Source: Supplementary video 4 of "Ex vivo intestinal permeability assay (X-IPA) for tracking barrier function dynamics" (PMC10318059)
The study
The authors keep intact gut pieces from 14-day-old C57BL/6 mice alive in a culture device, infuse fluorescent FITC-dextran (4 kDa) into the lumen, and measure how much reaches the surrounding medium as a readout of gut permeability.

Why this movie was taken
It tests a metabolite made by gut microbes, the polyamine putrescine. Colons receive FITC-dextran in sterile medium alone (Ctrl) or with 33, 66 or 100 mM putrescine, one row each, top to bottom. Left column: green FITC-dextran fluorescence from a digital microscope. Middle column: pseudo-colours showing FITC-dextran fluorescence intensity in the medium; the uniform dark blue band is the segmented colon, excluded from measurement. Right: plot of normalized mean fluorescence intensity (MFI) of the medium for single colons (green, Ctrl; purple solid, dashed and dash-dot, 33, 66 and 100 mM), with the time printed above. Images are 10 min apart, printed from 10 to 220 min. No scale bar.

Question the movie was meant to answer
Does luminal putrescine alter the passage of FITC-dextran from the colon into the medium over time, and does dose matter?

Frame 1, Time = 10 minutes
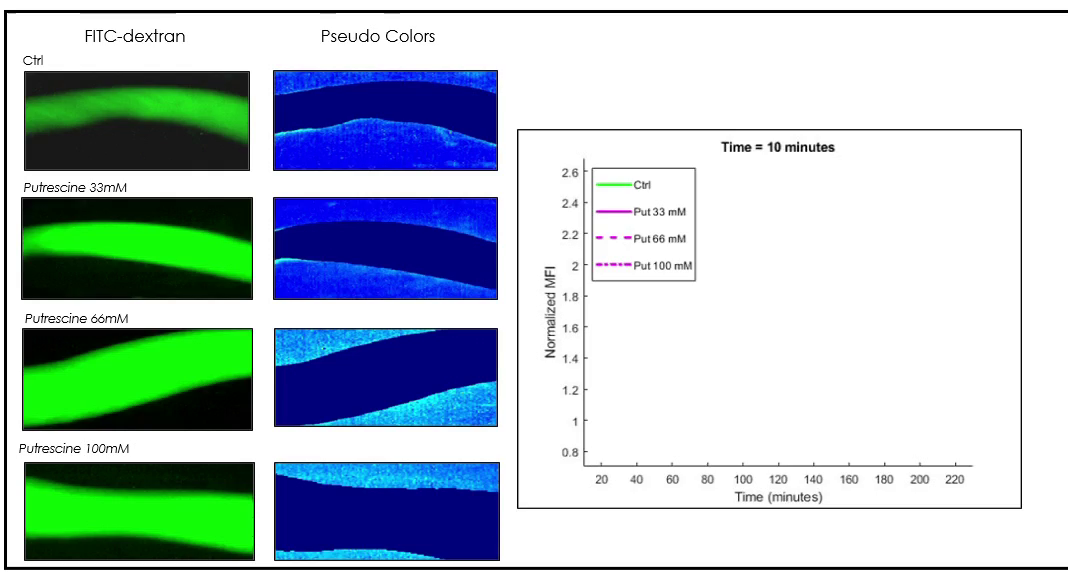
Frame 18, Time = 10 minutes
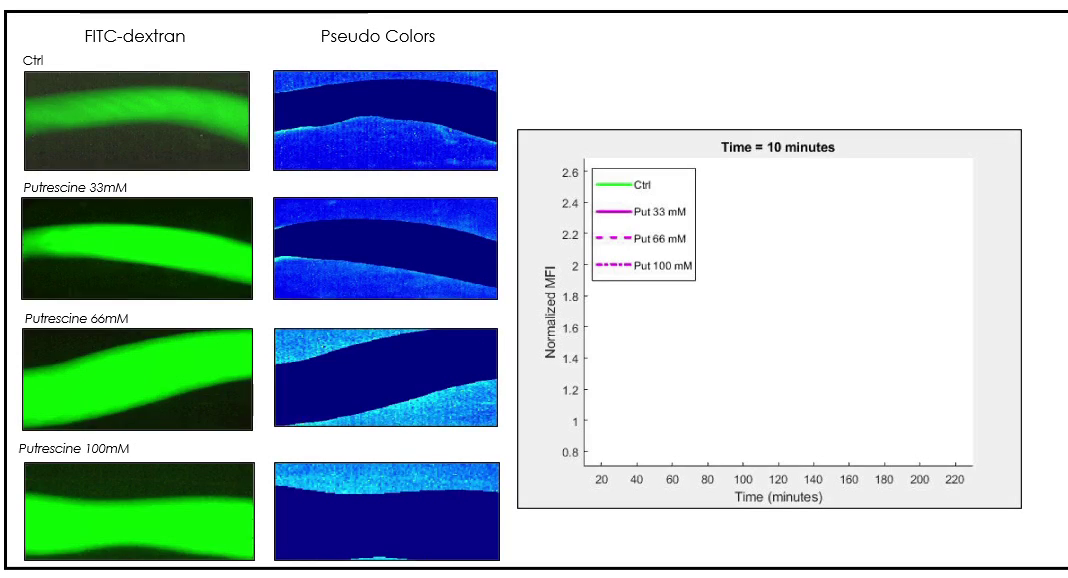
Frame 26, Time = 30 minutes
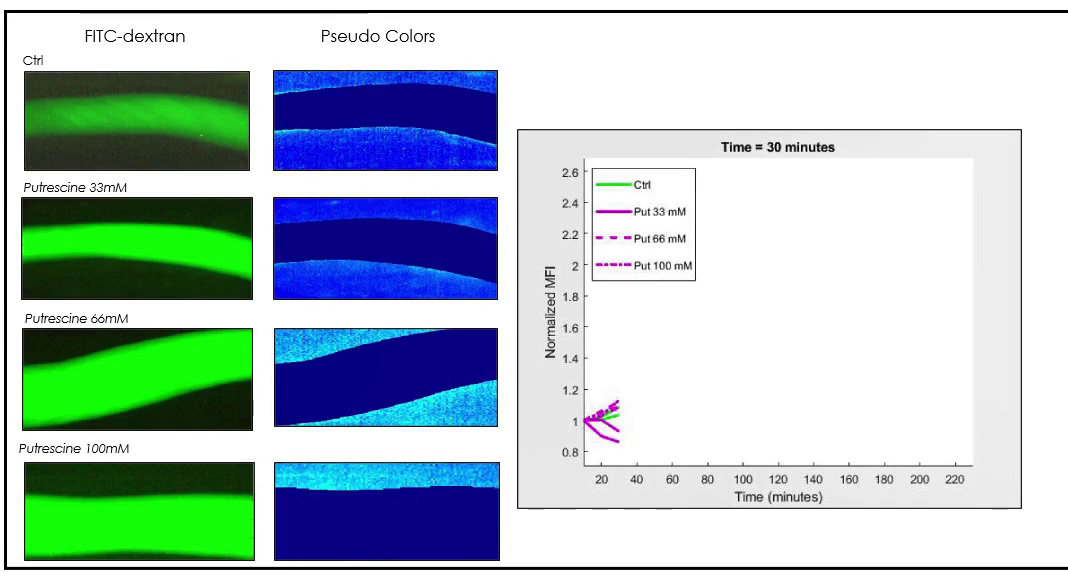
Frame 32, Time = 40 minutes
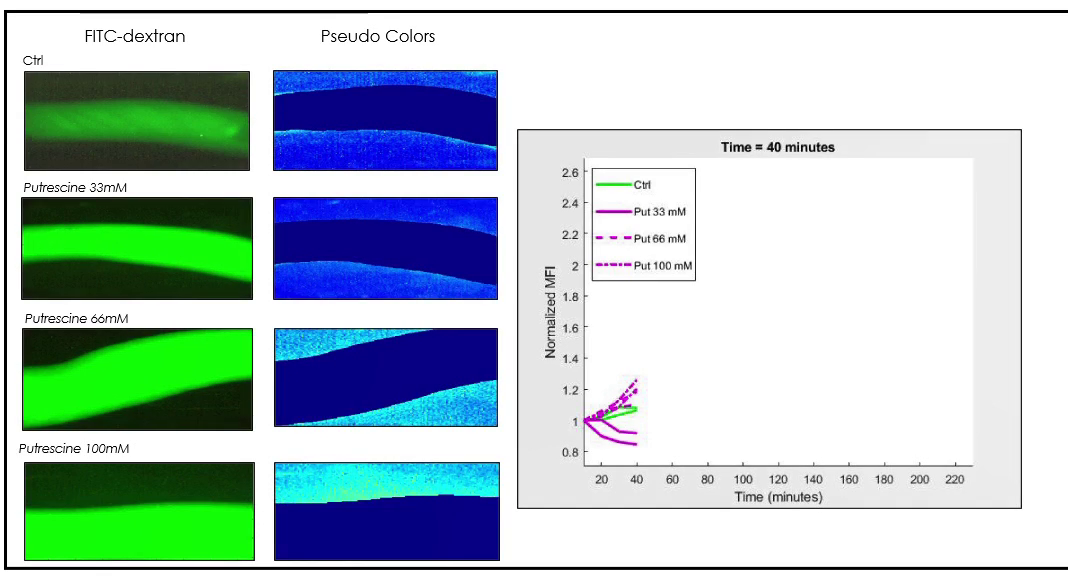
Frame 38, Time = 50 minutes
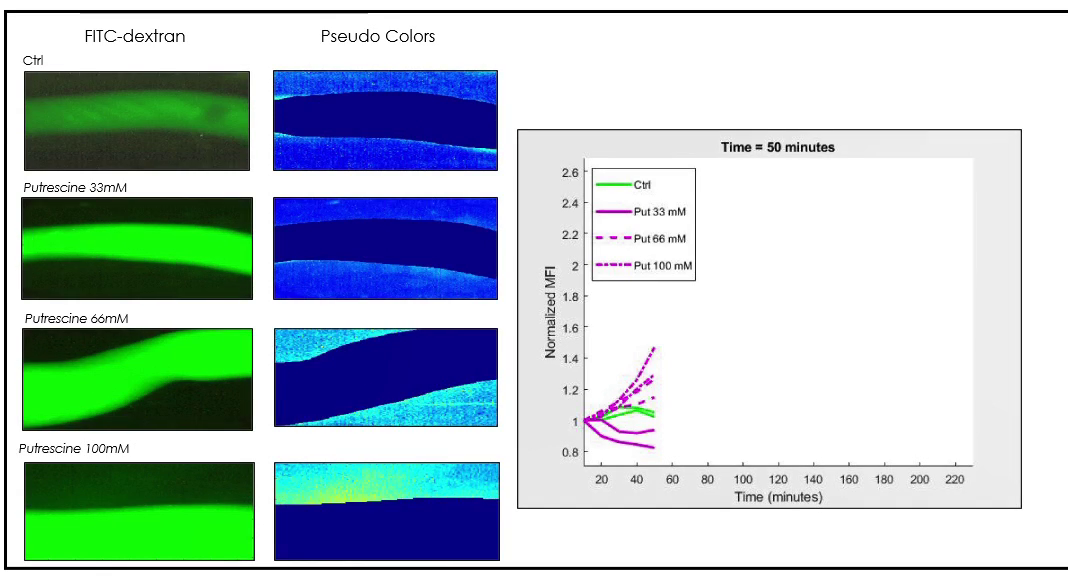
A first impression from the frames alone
Part of the signal may report pH rather than dextran amount. Seen: the control lumen is much dimmer than every putrescine lumen from the first image and dims further during the first 90 min, while its medium hardly rises. The medium at 66 and 100 mM is already brighter at 10 min. Established: fluorescein brightens as pH rises through roughly 5-8, and putrescine free base is strongly alkaline, whereas its dihydrochloride is not. Inference: control contents may acidify through fermentation or tissue metabolism, while putrescine may alkalinise or buffer the lumen. Putrescine leaking out could also brighten tracer already in the medium. Unequal filling, exposure or bleaching could explain the same differences, and the salt form and pH are not given here.

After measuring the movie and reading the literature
Acidity is unlikely to fake the putrescine leak
The green tracer does get brighter in less acid fluid, but the visual clues offered here come mostly from display scaling and camera saturation, and near normal culture pH the effect should be too small to explain the glow that builds up around colons given high doses of putrescine, although pH itself was never measured.

The tests that would settle this (measured pH, a pH-insensitive dextran, putrescine mixed with dye) cannot be run on a movie. What follows is a bound, not a measurement of pH.

The idea is chemically sensible: fluorescein is dimmer in acid, and putrescine free base is alkaline. The control lumen truly fades, from green 196-209 at 10 min to 117 at 90 min, then levels off. But all three putrescine lumens are clipped, so they cannot be compared with it. The authors' calibration saturates near 100 ug/mL, while 500 ug/mL was infused. Nor is dimming specific to controls. In three other movies all six lumens dip; two, both in the ethanol movie, end lower, and four end brighter than they began. Filling, thickness or movement is the likeliest cause (inference).

The second cue, brighter medium at 66 and 100 mM at 10 min, exists only in pseudo-colour. In the green panels neither exceeds control (about 27 and 44-48 against 49). The opening stills are also displayed differently from later frames, in four of four green panels here and three of three in video 5.

The later rise is real: 2.33-fold at 100 mM and 2.04-fold at 66 mM in raw green, also far from tissue. All four plotted colons at these doses rise. With a pKa near 6.4, complete deprotonation brightens FITC only 1.07-1.25 times from pH 7.0-7.4. EGTA and B. adolescentis give similar rises without putrescine.

Three results limit this. If medium started near pH 6.0, the ceiling would be 2.0-3.5 and could cover the 66 mM rise; buffering and CO2 make that unlikely. The displayed 33 mM panel, plotted as flat, rises 1.17 times in pixels, small enough for pH, leak or glare. And the fluorometer endpoint, which gives the same dose order, also reads FITC, so it is not independent. A review describes putrescine lowering electrical resistance, which is independent, but second-hand.

The paper names neither salt form nor pH, and keyword search found no discussion of it. Figures 1-2 and S1-S2 contain no such control. The remaining open possibility is different: unneutralised or hyperosmotic putrescine might injure epithelium and cause a genuine leak. That is untested. Overall: control fading confirmed, cross-row cues mostly saturation and display artefact, pH not supported as the main cause.

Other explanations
1) pH supplies over 20% of the 66-100 mM rise: about 0.1. For: FITC is pH-sensitive; free base would give about pH 8.2-8.4 under 5% CO2 (estimate). Against: ceiling 1.07-1.25x from pH 7.0-7.4. Not directly tested. A 1.17x change like the 33 mM panel could be pH, leak or glare.
2) Acidification dims the control lumen: about 0.1 as main cause. For: pH unmeasured; the fall does happen in a lumen with little medium rise. Against: via Fig. S1B the fall is about 5-fold, needing pH 5.3-5.8 or lower in buffered infusate; it stops at 90 min; 4 of 6 lumens elsewhere dip and then brighten.
3) Filling, dilution, thickness or movement dims the lumen: about 0.7. For: recovery in other movies, local dips and patches. Against: control width is about constant (30-36 px), so no simple collapse.
4) Bleaching: about 0.1. Against: plateau here, recovery elsewhere.
5) Glare from the lumen lifts medium readings: real (about 119 at 4-8 px against 98 at 28-32 px, 100 mM, frame 164) but minor, since the rise is present far from tissue and the clipped 33 mM lumen gives only 1.17x.
6) Alkaline or hyperosmotic injury causes a true leak: about 0.2, untested; no 70 kDa putrescine control is shown.

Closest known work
Nearest for the dye effect: PMC3220666 (opened), FITC changes steeply at pH 5-8, pKa 6.4; silica particles, no gut. PMC5727509 (opened): FITC conjugate brighter at neutral-alkaline pH, inflection 6.17. Nearest for the biology: PMC13708294 (opened, passages), a review reporting a screen where putrescine disrupted tight junctions in Caco-2/T84, mouse colon and mice, lowered TEER, and taurine blocked it; this supports a real barrier effect, though TEER here is second-hand. The primary screen was not found. PMC10318059 (opened): source. PMC1274320 (opened): putrescine more toxic to E. coli at high pH; bacteria only. PMC7020012 (opened, passages): polyamines generally support the barrier. Left as new: nothing positive; only a numerical bound on the pH bias in this movie and a display artefact.

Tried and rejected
PH from lumen brightness across doses: rejected, 3 of 3 putrescine lumens clipped. 10-min medium across rows: rejected, pseudo-colour and green disagree and opening stills are displayed differently. Glare as main cause: rejected by the rise far from tissue. My first reading that the ileum control dimmed 173 to 119 was wrong: videos 2 and 3 open on a final-time still; from the true start it goes 129, 119, 173. 'No rise at 33 mM' was too strong: plotted flat, but the displayed panel rises 1.17x. Single-colour RGB movies hold no calibrated pH information. Ten searches found no direct test of this bias in gut organ culture.

